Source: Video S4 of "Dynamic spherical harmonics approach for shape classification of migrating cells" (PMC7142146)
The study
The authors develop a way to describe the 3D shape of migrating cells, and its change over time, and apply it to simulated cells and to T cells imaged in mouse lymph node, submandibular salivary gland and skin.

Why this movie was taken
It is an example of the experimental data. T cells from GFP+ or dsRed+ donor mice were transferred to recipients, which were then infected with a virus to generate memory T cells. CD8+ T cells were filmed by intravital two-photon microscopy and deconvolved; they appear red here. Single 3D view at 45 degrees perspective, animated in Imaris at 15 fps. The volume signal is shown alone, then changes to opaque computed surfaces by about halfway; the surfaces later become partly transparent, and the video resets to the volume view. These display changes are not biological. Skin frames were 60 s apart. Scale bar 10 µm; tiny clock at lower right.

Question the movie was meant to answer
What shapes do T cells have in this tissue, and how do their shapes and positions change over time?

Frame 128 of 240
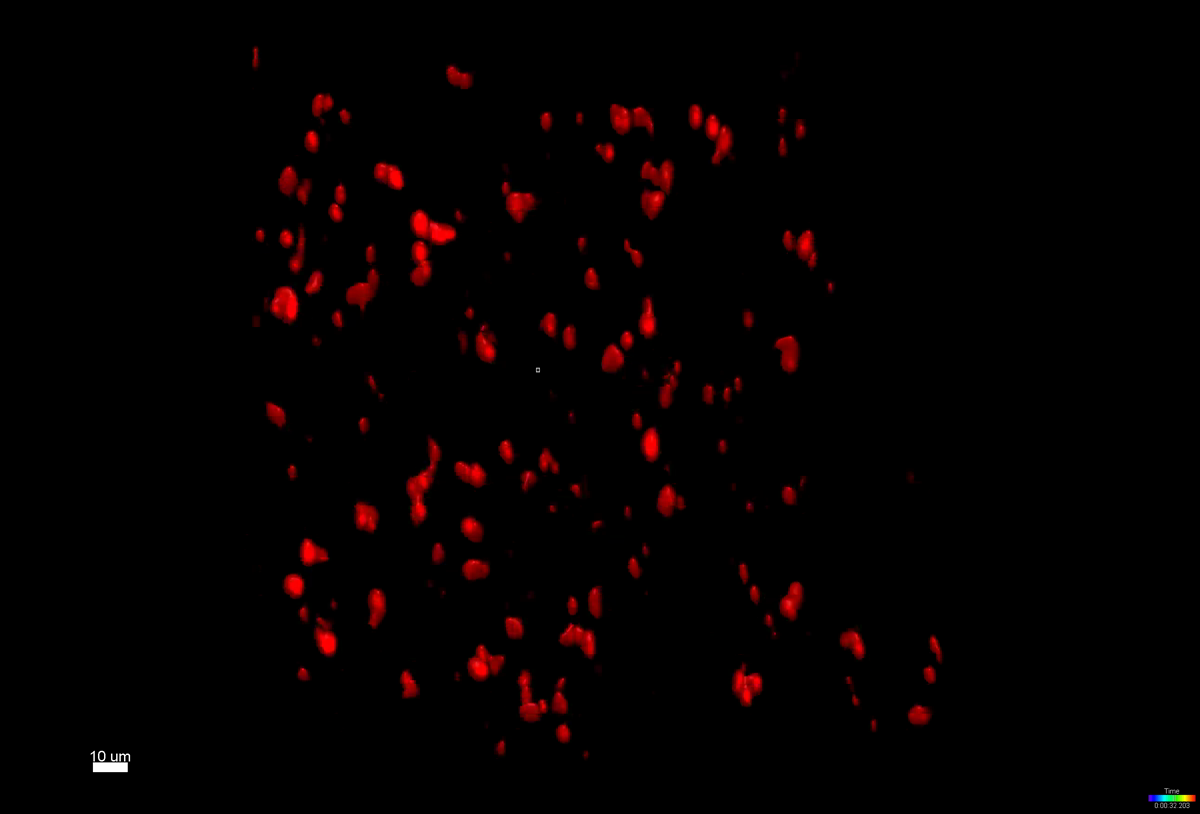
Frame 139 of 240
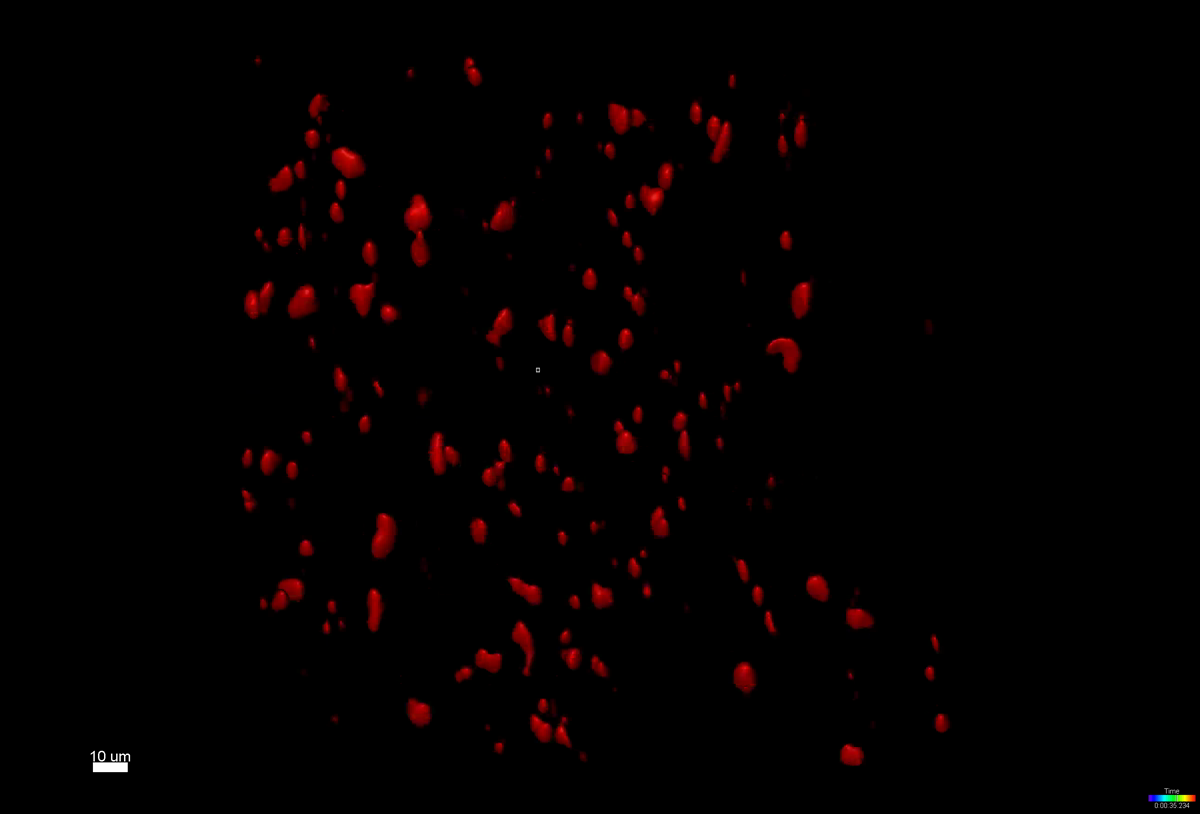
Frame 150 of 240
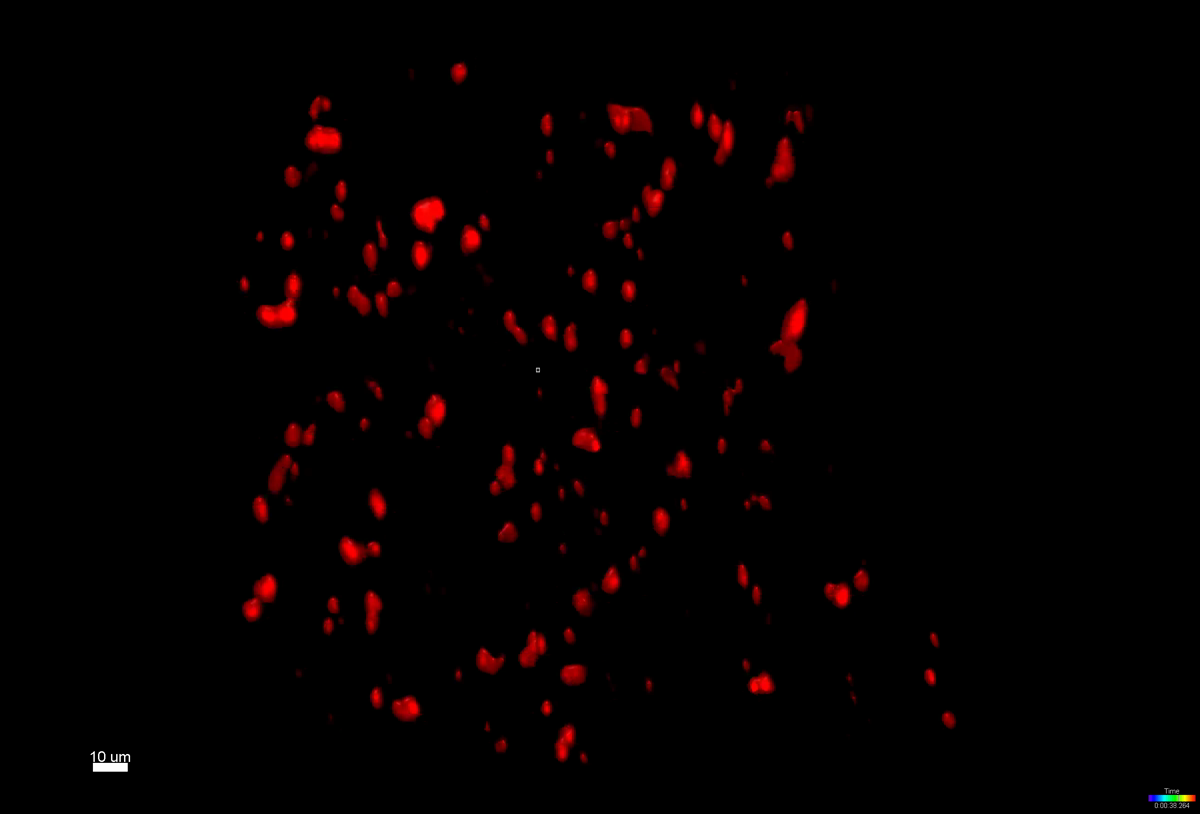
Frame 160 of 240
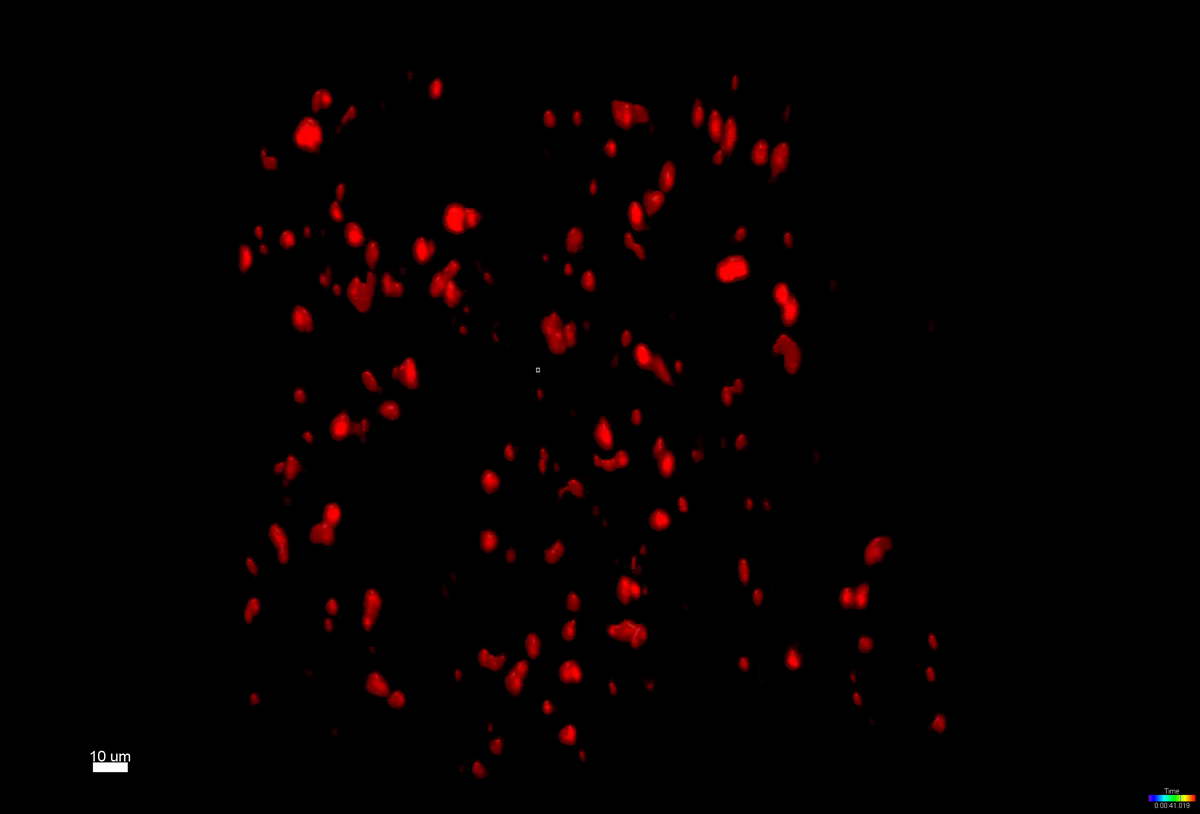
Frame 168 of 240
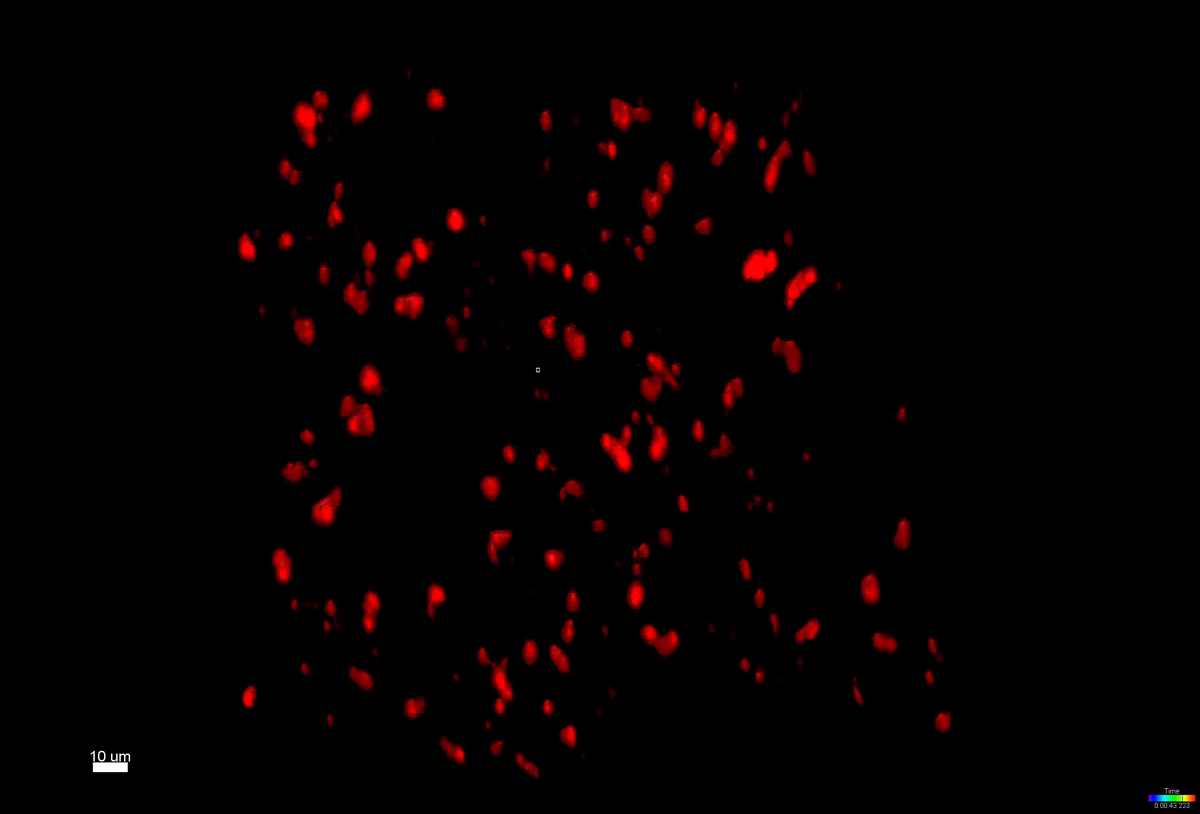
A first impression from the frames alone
A crawling T cell arrives, becomes small and compact, and stops beside the anchored pair, then disappears as other cells arrive. In frames 124-137 a rounded cell moves toward the edge pair. From about frame 137 to 196 a smaller oval body occupies almost the same place below the pair, making a row of three. It is faint or gone around frames 200-209, when other migrants reach the pair. The notes saw the approach but not the long stop. If this is one cell, it shows a switch from migration to arrest, and a motile T cell taking on the look of the many small sessile bodies. That would support some of those bodies being arrested T cells rather than autofluorescent host cells. Arrest on an antigen-presenting cell or adhesive fibre is inference, and so is any link between its disappearance and the newcomers.

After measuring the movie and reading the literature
A moving T cell pauses, then slips away
In what is almost certainly a lymph-node movie, one T cell crawls in, stays near two fixed spots for about five minutes, then thins and appears to move toward them before fading, which fits the ordinary stop-and-go movement of these cells.

The tests that would settle the cause cannot be run here: there is no depth information, no antigen or calcium signal, and no labelled neighbour. What follows concerns one cell.

The film holds 61 time points. It is almost certainly lymph node rather than skin: it is the missing MOESM5 and matches the lymph-node panel of Fig. 2c, while MOESM7 shows the branched cells of the skin panel. Lymph-node time points were 20 s apart.

A T cell enters the sparse outer corner at t30 and moves about 39 px in five steps. From t35 to t50, about five minutes, it stays within 8 px, roughly 2 um. Its median step falls from 8.6 to 2.6 px; a fixed neighbour measures 1.9 px. The site was dark at all 32 earlier time points, so the first reader's own refutation is not met.

Two parts of the description need changing. The cell shrank, but only moderately at first, from a median of 301 to 226 px, and the fixed neighbour fell 12% too. It was larger than that neighbour at 13 of 16 time points, and it became more elongated rather than rounder. At t48-t50 it fell to 138 px while the neighbour grew, so that late change is not display. Nor does it simply vanish: from t51 it is thin and dim and shifts up beside the lower fixed body before fading, although nearby cells make its identity less certain there.

A routine pause is the likeliest reading. The same filter found a comparable stop in 2 of 18 eligible tracks here, counting this cell. In the salivary-gland movie, 2 of 17 tracks arrive, become compact and hold for about ten time points; in skin 0 of 10 do, the one hit being fragmentation. So the event is not unique, but neither is it frequent. Sliding in depth or out of the slab remains possible, because the cell is at the edge and both area and intensity fall at the end. Antigen-driven arrest is untested. That fixed bodies are arrested T cells is not supported by this one cell, which resembled them briefly.

The source paper analyses shape; it mentions no pausing and none of Figs 2, 7, 8, S4 or S11 plots it. Stop-and-go motion of lymph-node T cells is published. A CD8+ paused state lasting many minutes is too, in a model where pauses and runs rarely mix; one projected track cannot test that. What is left is a single instance of known behaviour.

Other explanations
1. It slid along the viewing axis, or partly out of the imaged slab, and did not truly stop: about 15%. FOR: it lies at the sparse outer edge; area falls 301 to 226 to 138 px and intensity 310 to 237 to 114 while the anchor rises at the end; a nearby cell shrinks and vanishes. AGAINST: size holds roughly over t35-t47. Untestable without depth.
2. Antigen- or APC-driven arrest: about 7%. FOR: confinement beside fixed bodies. AGAINST: imaging >=30 days after infection. Untestable; nothing is labelled.
3. Identity swap, with the mobile cell leaving and a sessile body appearing: about 5%. AGAINST: site empty at 32 of 32 earlier time points, one body throughout the approach. This was the first reader's refutation test.
4. Display artefact: about 3% for the stop itself. Part of the early shrinkage may be display, since the anchor fell 12% too.
5. 'Some small fixed bodies are arrested T cells': not supported, from n=1. The stopped cell was larger than the anchor at 13 of 16 time points and less still. AGAINST this rejection: the 3 smaller time points do look like such a body.

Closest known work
Nearest: PMC5747518 (opened in passages). Same: T cells in lymph node show typical stop-and-go motility, with spontaneous pauses that coincide with calcium signals without specific antigen. Differs: human T cells and Cd4-Salsa6f mouse T cells, steady state, calcium reporter. Pause lengths were not in the passages read, so the 5 min is not compared.
PMC4334969 (opened in passages). Same: CD8+ T cells in lymph node, a paused state lasting many minutes. Differs: uninflamed node, population fit; it finds runs and pauses not well mixed, which goes against reading a quick switch as fully routine.
PMC5647329 (opened in passages). Same: switching between confined and straight migration. Differs: inflamed lung, effector cells.
PMC6743022 (search abstract only; not opened): transient versus arrested contacts during priming.
LEFT AS NEW: only that one cell in a memory-mouse lymph-node film paused at a spot near two fixed bodies. That is an instance, not a new finding.

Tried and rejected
Body already at the site: rejected, 32 of 32 earlier time points empty. Repeated frames: present, 61 unique time points. Display change as cause of shrinkage: possible for part of the early fall, not for t48-t50. Rounding up on stopping: rejected, aspect ratio rose. Whole-field pause rate: not claimed, since by eye 2 of 4 hits look like merges or swaps. My first report described salivary cell A as staying near one spot; tracking shows that it arrived, held and left, and a second cell also qualifies. The skin hit was fragmentation. A link to the newcomers: one coincidence, untested. Label 'skin': rejected. First scripts failed on import and memory errors and were redone.

